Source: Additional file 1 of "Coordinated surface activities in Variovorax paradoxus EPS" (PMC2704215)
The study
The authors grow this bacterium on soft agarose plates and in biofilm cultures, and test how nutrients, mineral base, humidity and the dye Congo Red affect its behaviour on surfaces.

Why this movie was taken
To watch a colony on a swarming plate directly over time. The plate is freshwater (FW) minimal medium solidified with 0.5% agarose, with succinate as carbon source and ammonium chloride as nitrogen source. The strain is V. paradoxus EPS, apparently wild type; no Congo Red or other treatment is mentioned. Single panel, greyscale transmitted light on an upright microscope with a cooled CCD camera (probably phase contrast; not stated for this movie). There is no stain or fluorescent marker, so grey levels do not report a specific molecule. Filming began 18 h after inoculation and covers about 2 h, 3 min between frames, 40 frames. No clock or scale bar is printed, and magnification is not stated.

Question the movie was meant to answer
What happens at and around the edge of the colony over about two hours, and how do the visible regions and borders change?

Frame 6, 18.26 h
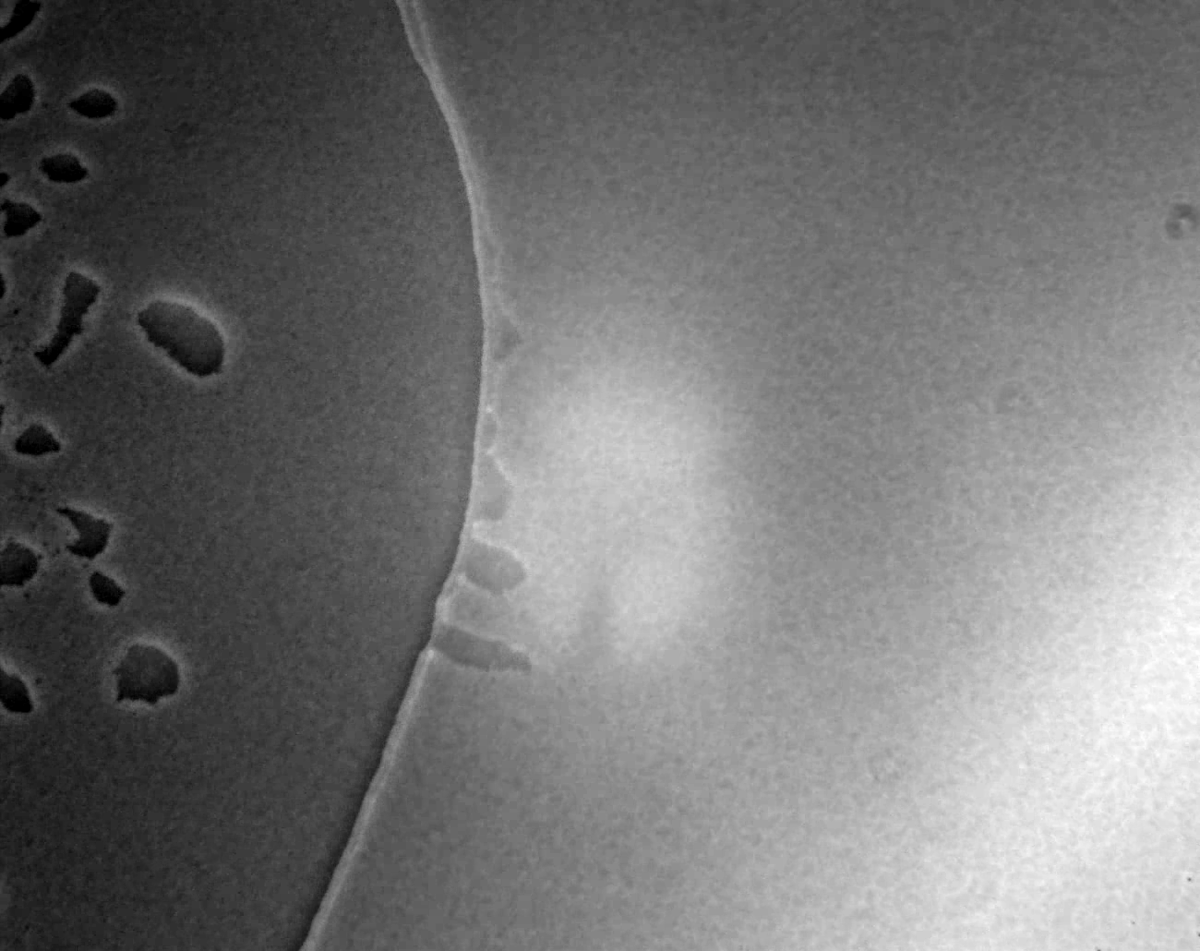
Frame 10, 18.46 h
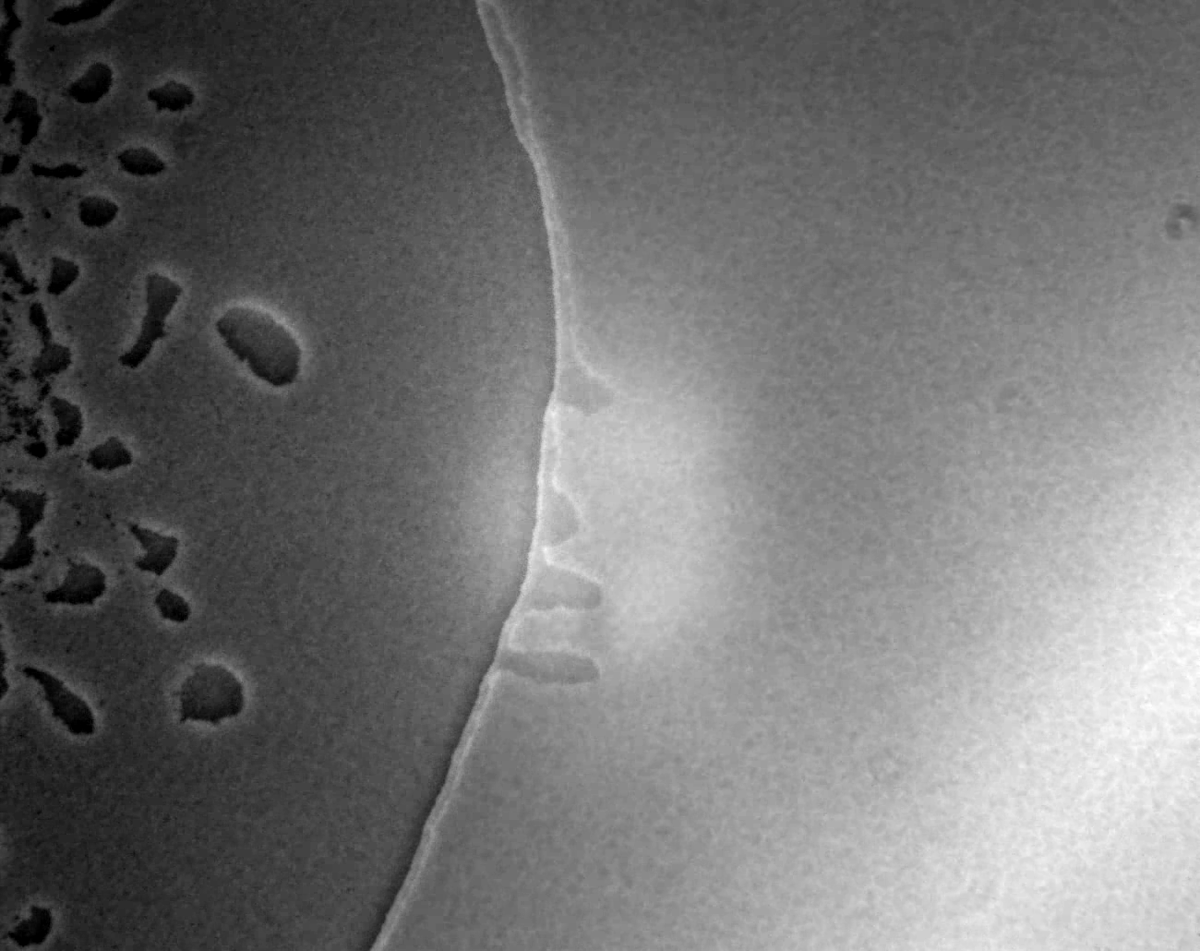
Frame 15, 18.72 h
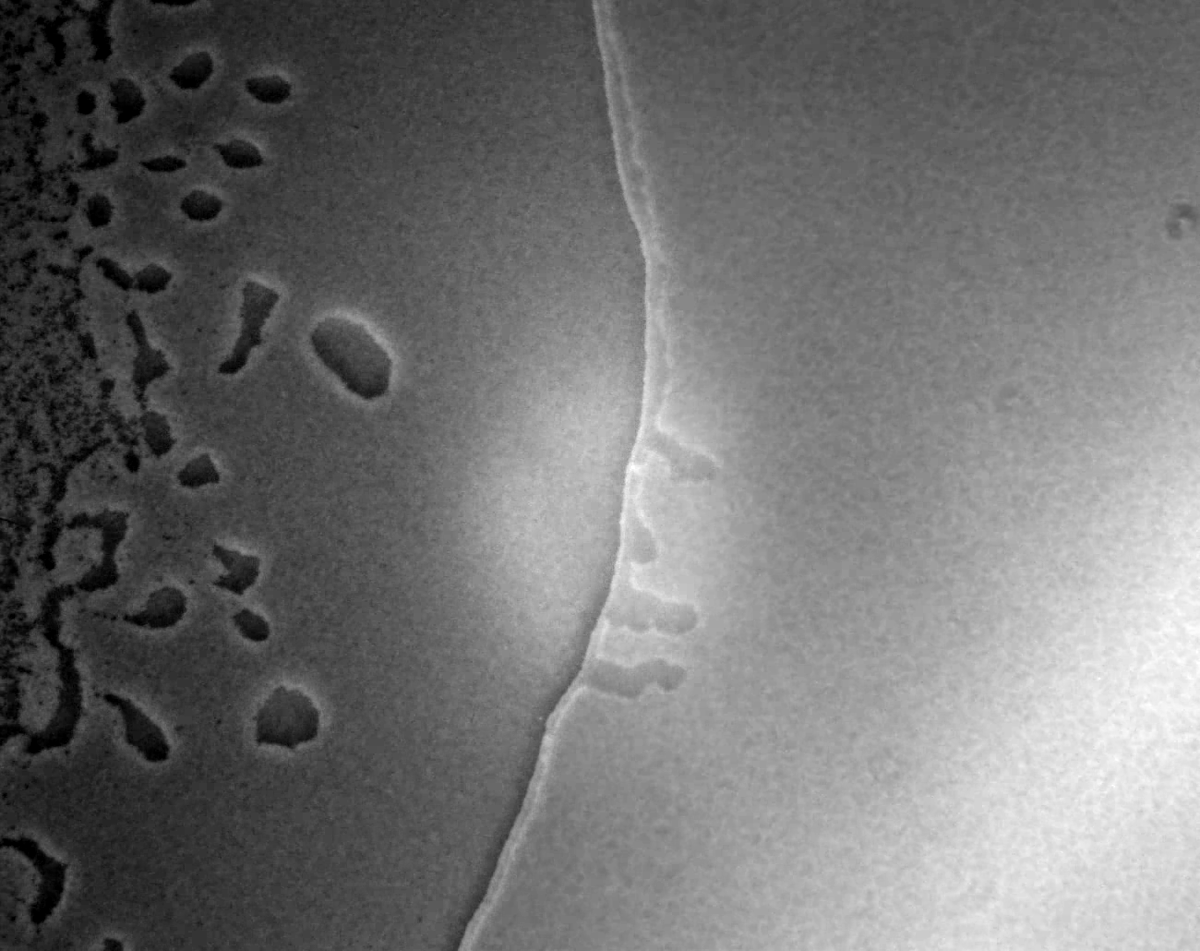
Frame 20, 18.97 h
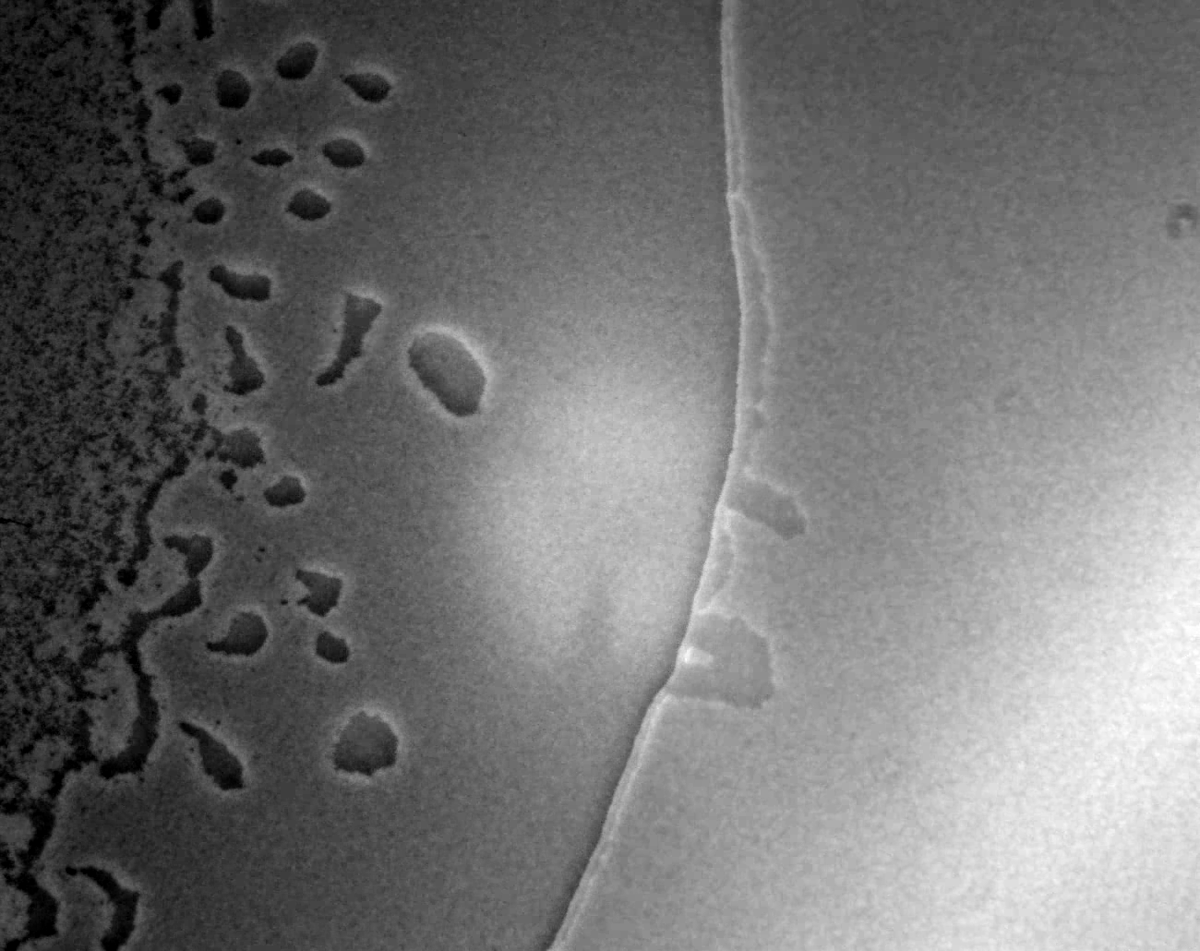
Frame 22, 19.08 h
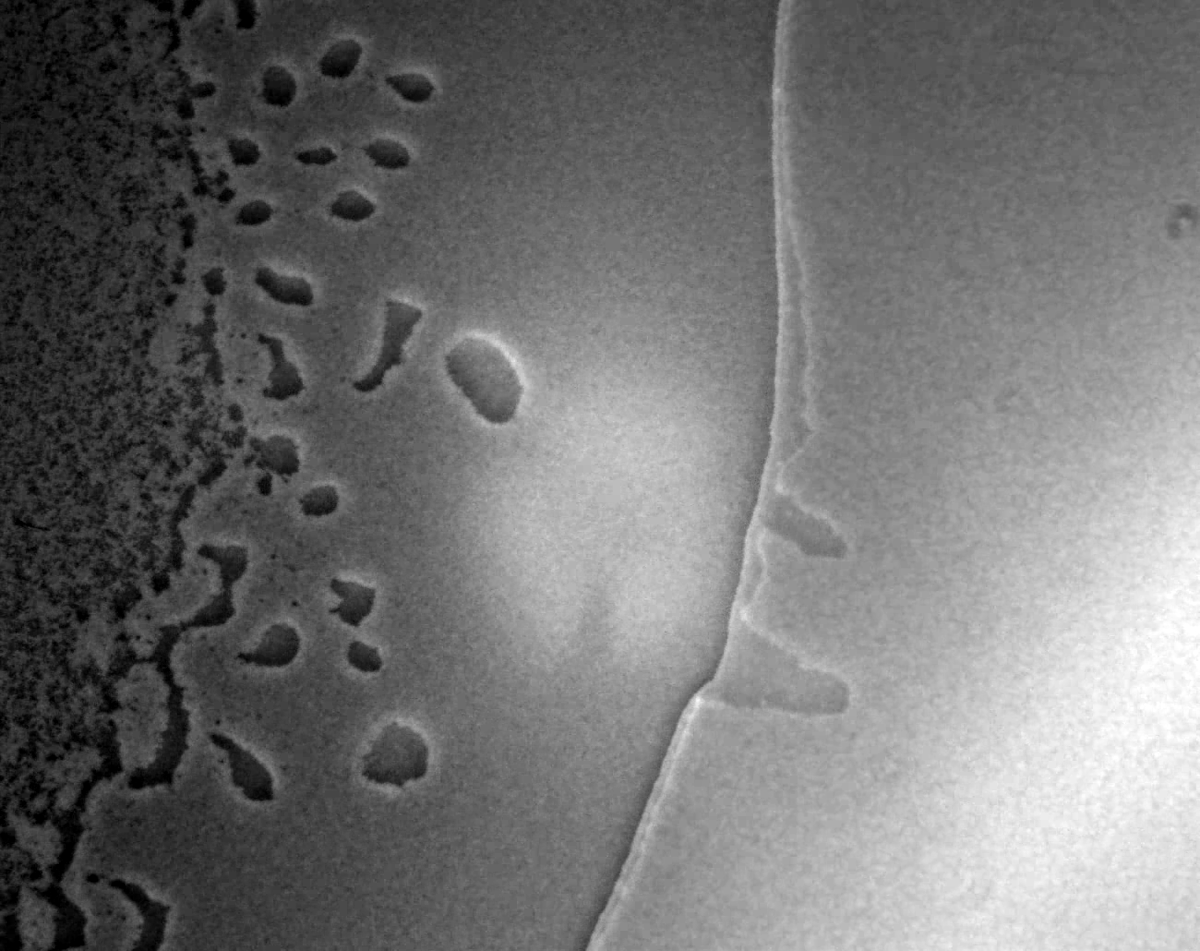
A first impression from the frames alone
Separate clusters turn in the same sense as they travel, suggesting a sheared carrier sheet. Frames: the notes say the clusters keep their shapes, but their orientation also changes. The long axis of the large oval starts nearer the direction of advance and ends much nearer parallel to the rim. The funnel-shaped cluster starts roughly parallel to the rim and ends clearly tilted. The line joining the close pair turns the same way. Inference: this sense of turning fits the fringe side moving faster than the finger side, so the clusters would act as vanes in a sheared sheet. Sideways stretching alone could turn the oval but should not turn the funnel away from the margin. Rafts swimming independently would not be expected to share a rotation sense. This would give a motility-independent test of passive carriage.

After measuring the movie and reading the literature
Most drifting clusters turn one way behind swarm edge
Behind the advancing edge of one soil-bacterium swarm, 13 of 15 well-measured dark clusters slowly turned clockwise, the sense expected from the uneven forward flow, but the amount each one turned did not match that flow.

The strongest test of the 'vane' idea came out against it. When each cluster's turn is predicted from the motion of the others, only 4 of 15 fall within 5 degrees (3 of 15 with a quadratic field), and there is no significant correlation across clusters. Beads, a flagellar mutant and a second movie are not available, so passive carriage is untested.

What is seen is narrower. As this Variovorax swarm edge advances, 13 of 15 well-registered clusters turn clockwise; the method recovered known synthetic turns to within about 0.6 degree. Among all 20 tracked, 16 turn clockwise, but their mean is not distinct from zero because several small clusters near the dense front give unstable fits. The large oval turns steadily, 23.5 degrees. The funnel first turns about 5 degrees the other way, then about 11 clockwise, net 6. The close pair's joining line turns 15 degrees, while its members scarcely spin. Clusters also change shape, so some tilt is outline change.

The setting does shear. Upper clusters move forward at 20-23 pixels per frame, lower ones at 15-16. Their positions show 10.7 degrees of clockwise rotation over frames 11-40, with stretching along the rim and shortening along the advance. The rim turns clockwise too, most at the top, and cluster turning is graded the same way (Spearman -0.72). The mean turn of the 15, 12.3 degrees, resembles the 12.3-13.3 predicted. That match should not be over-read: the upper nine turn 18.0 against 13.0 predicted and the lower six turn 3.8 against 13.6 or 10.6. The sign is explained; the size is not. Strain alone would turn the funnel and tear the other way, so some shared rotation is needed for those two.

My reading, inferred, is that shear of a common layer sets the sense of turning, with strain, contact and outline change adding much scatter. A cell layer swimming coherently would look the same, and the movie cannot say which.

The paper does not report this. It cites the video for extruded polysaccharide and suggests polysaccharide-driven fluid flow; Figures 1-7 are stills or diameters. The nearest work opened maps film vorticity with beads in Bacillus swarms. What remains new is a common turning of clusters and rim at one unevenly advancing edge: an expected consequence of uneven spreading, measured once.

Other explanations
1. Coherent swimming of a cell layer that shears as a whole: predicts the same turns; not separable here (about 0.25 as the driver, untested).
2. Pure strain turning long axes: contributes, not the whole (about 0.15). The stretch axis is about 95-100 deg. Over frames 12-31 strain alone predicts -3.5 for the funnel and -12 for the tear, registered +5.3 and +3.9. But many upper clusters (a, b, c, ov2) start near 0-13 deg, where strain could add CW turn, so they do not discriminate; and the six roundest clusters, least sensitive to strain, give 13.1 deg with a wide interval (2.5-26.4), 5 of 6 CW.
3. Outline change (tails, growth, contact with the dense front): real for h, pairU, pairL, the early funnel; d (aspect 1.5, +41) is beside the dense front and poorly fitted; g, k, l, f, i had poor or unstable fits. As the whole cause of the shared sign: about 0.15; it cannot easily give the oval's 7 of 7 CW steps.
4. Independent swimming: predicts random sign; 13 of 15 speaks against (about 0.05), 16 of 20 less strongly.
5. Full deformation with the sheet: affine prediction is poor for angle (RMSE 32.5 against 8.8 for vorticity and 10.1 for no turn; a check, inflated by near-round cases); aspect-ratio change r=0.31, p=0.27.
6. Camera rotation or drift: rejected (turn varies with position).

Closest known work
Nearest opened: PMC4613199 (passages), beads give velocity and vorticity maps of the film over B. subtilis swarms, including the advancing edge. Same: vorticity in a swarm film. Differs: fluctuating microvortices from inert beads. Left as new: a common, slow turning of cell clusters (13 of 15) and of the rim in one unevenly advancing edge.
PMC6299137 (passages): UV-passivated domains in Serratia swarms are eroded and immobile cells convected by vortical flows; no co-rotation of persistent clusters in those passages. PMC6491038 (passages): two-phase thin-film theory of swarm and biofilm spreading, axisymmetric, so without lateral shear. PMC12568390 (passages): M. smegmatis hydraulic sliding with aggregates in a fluid core; the authors ask whether aggregates move in the core. PMC10327653 (passages): surfactant flow in P. aeruginosa; nothing on cluster rotation in those shown. PMC3283707 (passages): same strain, still edge images of mutants. Not opened, abstract only: PMC6881698, PMC13293705.

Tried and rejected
Global threshold clipped large clusters under the lens glow. First tracker ran out of memory. Ellipse angles rejected for near-round or tailed clusters (pent, i, pairU). One-degree registration replaced by a continuous fit with synthetic control. Locally weighted velocity gradients at four length scales: no correlation with cluster turn; linear and quadratic leave-one-out fits: none. Fully affine outlines: poor. Joining lines of all pairs: 133 of 153 CW, but those lying at 120-150 deg turn CCW on average, so one pair's line is weak evidence. Subset checks: dropping d and h leaves 12 of 13 CW, mean 12.4; all 20 gives a mean not distinct from zero; upper and lower halves miss the prediction in opposite directions.

